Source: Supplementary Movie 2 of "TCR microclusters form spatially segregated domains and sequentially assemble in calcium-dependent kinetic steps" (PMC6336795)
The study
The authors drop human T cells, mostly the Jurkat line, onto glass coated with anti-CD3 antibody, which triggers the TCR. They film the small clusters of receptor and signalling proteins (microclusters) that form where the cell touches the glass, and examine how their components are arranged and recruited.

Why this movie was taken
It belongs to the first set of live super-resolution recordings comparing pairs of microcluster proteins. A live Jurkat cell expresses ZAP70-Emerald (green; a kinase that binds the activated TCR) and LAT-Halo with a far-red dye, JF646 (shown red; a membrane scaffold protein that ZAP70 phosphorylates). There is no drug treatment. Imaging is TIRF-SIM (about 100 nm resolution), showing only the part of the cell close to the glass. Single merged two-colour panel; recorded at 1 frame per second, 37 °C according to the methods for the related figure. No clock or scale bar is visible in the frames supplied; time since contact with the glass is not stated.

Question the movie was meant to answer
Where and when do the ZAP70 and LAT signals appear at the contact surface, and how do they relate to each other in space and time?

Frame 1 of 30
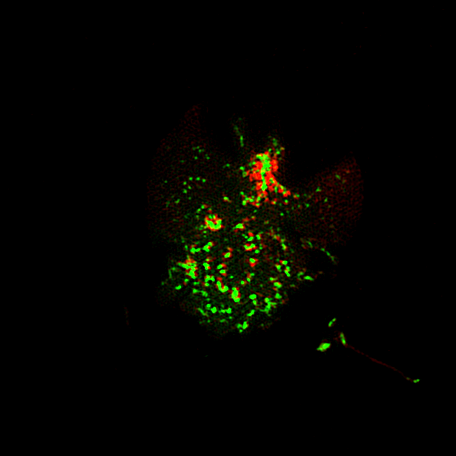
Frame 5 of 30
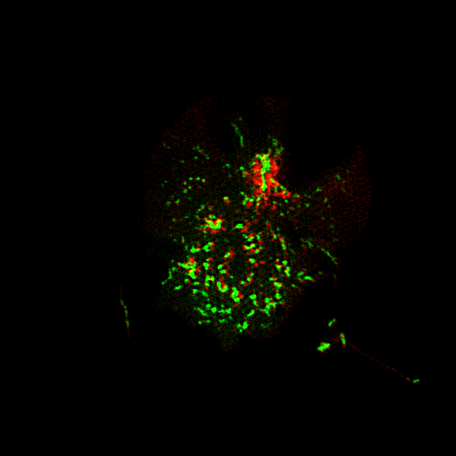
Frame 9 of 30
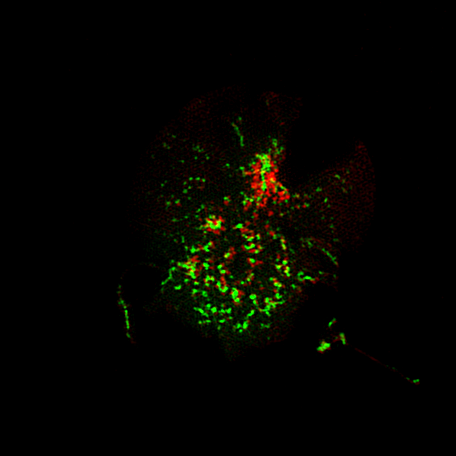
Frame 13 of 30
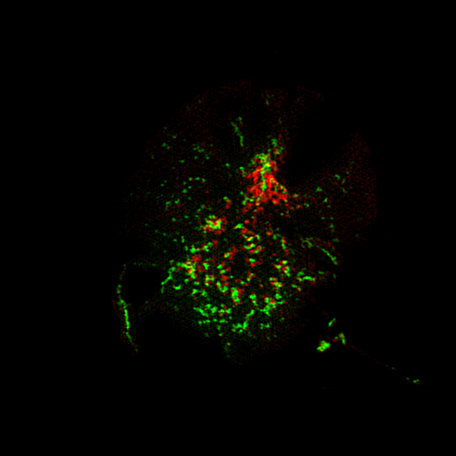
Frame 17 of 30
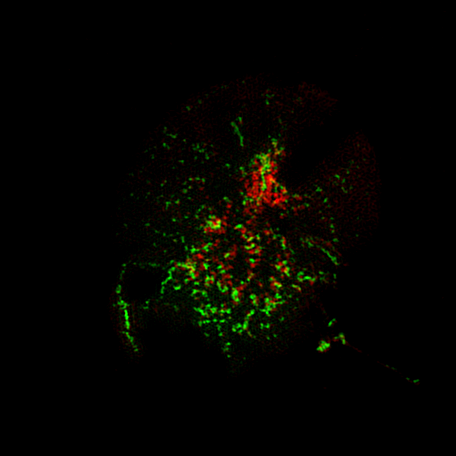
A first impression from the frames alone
ZAP70 clusters appear before dense LAT, but the delay differs so much between sites that a site-specific gate seems likely. Newly landed membrane gains ZAP70 puncta without dense LAT (lobe tip from about frames 11-13, upper sheet from about frame 13, thread from frame 5), and these sites stay LAT-poor to frame 30. One left-lobe punctum gains LAT within about 6 s of the start, while others take about 16-24 s. Many outer-margin clusters present at frame 1 never gain clear LAT. Kinase before scaffold follows the known pathway. The wide spread is not explained by the background. Inference: LAT nucleation is a threshold or stochastic step, or depends on local LAT supply, actin or calcium, and not only on ZAP70 age.

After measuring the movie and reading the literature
Kinase spots gain scaffold late and unevenly
In one filmed T cell, only 7 of 103 new outer kinase (ZAP70) spots that began without dense LAT scaffold gained it before the film ended, and 11 of 31 older spots in one lobe gained it during the film, but true start times were not filmed, so a site-specific gate remains untested.

When a T cell spreads over anti-CD3, each new patch of membrane gathers ZAP70, and the LAT scaffold is expected to build beside it afterwards. The first reader saw this order and saw sites differ widely in when LAT came. What this one film cannot give comes first: the true ZAP70 onset of the puncta that supply the spread, and any reading of calcium, actin or LAT phosphorylation. The proposed gate is therefore untested.

The lack of dense LAT at new outer puncta is mostly there. Contact area grows 74% and ZAP70 puncta nearly double. Diffuse LAT comes in with the membrane. In the far-left new membrane 0 of 10 new puncta gained dense LAT. Outside the centre 7 of 103 puncta born on film without LAT gained it, against 6 of 372 controls. Against a strict kinase-first rule, another 36 of 139 were above threshold at ZAP70 onset; edge artefacts inflate this by an unknown amount. LAT did not rise on average after ZAP70 onset.

In the left lobe 11 of 31 older puncta crossed during filming, four by frames 3-6 and seven at frames 17-26; nine never did, and two crossings did not hold. Eight of 72 controls also crossed. One gain is plain to the eye by frame 4.

All 31 were present in the first two frames, so their crossing times are not delays. Puncta deeper from the edge, probably older, cross earlier (Spearman -0.50), also after allowing for brightness. Some spread survives a crude age correction: 11 gainers at 19-64 s after contact, nine non-gainers at over 39-61 s. That inference cannot separate chance nucleation from supply, calcium or detection. Seven gains is far below the 55 simulated from the published 37 C lag. This fits longer lags in late-formed clusters, but my threshold misses weak clusters.

The SLP76 movie gives a similar pattern: 15 late gains among 58, 38 with none, 2 of 293 controls; late gains range from 22 to 3 with threshold. It was recorded at 21 C.

The source paper reports the delay and plots its spread in Fig. 3e, though it calls the delay non-stochastic; a reviewer raised variability. A late, probabilistic LAT step is already measured in PMC9718779. This movie is compatible with that known behaviour and does not test it. Filming from first contact with calcium read out would.

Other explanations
1. Stochastic or threshold LAT nucleation at each site as the main source of spread (about 25%). For: estimated ages of gainers and non-gainers overlap and dimmer puncta gain later or never; probabilistic condensation is published. Against: no true onset times, one cell, and only 7 late gains among new puncta.
2. Lag prolonged in late-formed clusters (compatible with either). For: 7 of 103 gained LAT against about 55 [47-62] simulated from a 12+-5 s lag and 15 [8-22] from 27+-12 s. Against: 7 lies just below even the slow range; simulated lags use the paper's half-maximum definition and my absolute threshold misses weak clusters; calcium was not imaged.
3. Detection limit or display scaling as the whole account (about 10%). For: noisy red sheet; tip, upper-sheet and Movie 3 counts shift with threshold. Against: the same measure finds lasting mid-film gains in the left lobe.
4. Local LAT supply: diffuse LAT is lower in far-left new membrane (control medians 2.6-4.4, against 7.5-16.6 in the left lobe). Untested; confounded with distance from the glass.

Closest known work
Nearest: PMC9718779 (opened, passages): LAT condenses abruptly after an extended delay, mean about 23 s, with a delay-time distribution and a success probability peaking near 0.25. Same: late, probabilistic LAT step. Differs: single pMHC binding events as the clock, primary mouse T cells, no ZAP70 clock; it warns of LAT pre-clustering in Jurkat.
PMC6336795 (opened, source): same pair and delay, spread plotted; differs in reading it as non-stochastic and not counting failures.
PMC12071625 (opened, passages): ZAP70 puncta precede LAT clusters, described as highly coordinated.
PMC5964120 (opened, passages): plasma-membrane LAT first, vesicles later; a supply alternative.
PMC12636440 (abstract only): delay before condensation from low binding probability.
Left as new: only counts of peripheral anti-CD3 clusters without LAT gain in a short window, in one cell.

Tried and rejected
Absolute LAT threshold: rejected, diffuse LAT alone exceeded it, and a check used wrong sector coordinates. Core waits: uninformative, controls crossed at similar rates (67 of 98, against 13 of 17 born puncta). Movie 3 centre: controls also positive (32 of 183). Alignment to ZAP70 onset: no LAT rise in the main movie, and only 4.3 to 5.8 then back to 3.6-4.6 in Movie 3, so it is insensitive and not proof of failure.

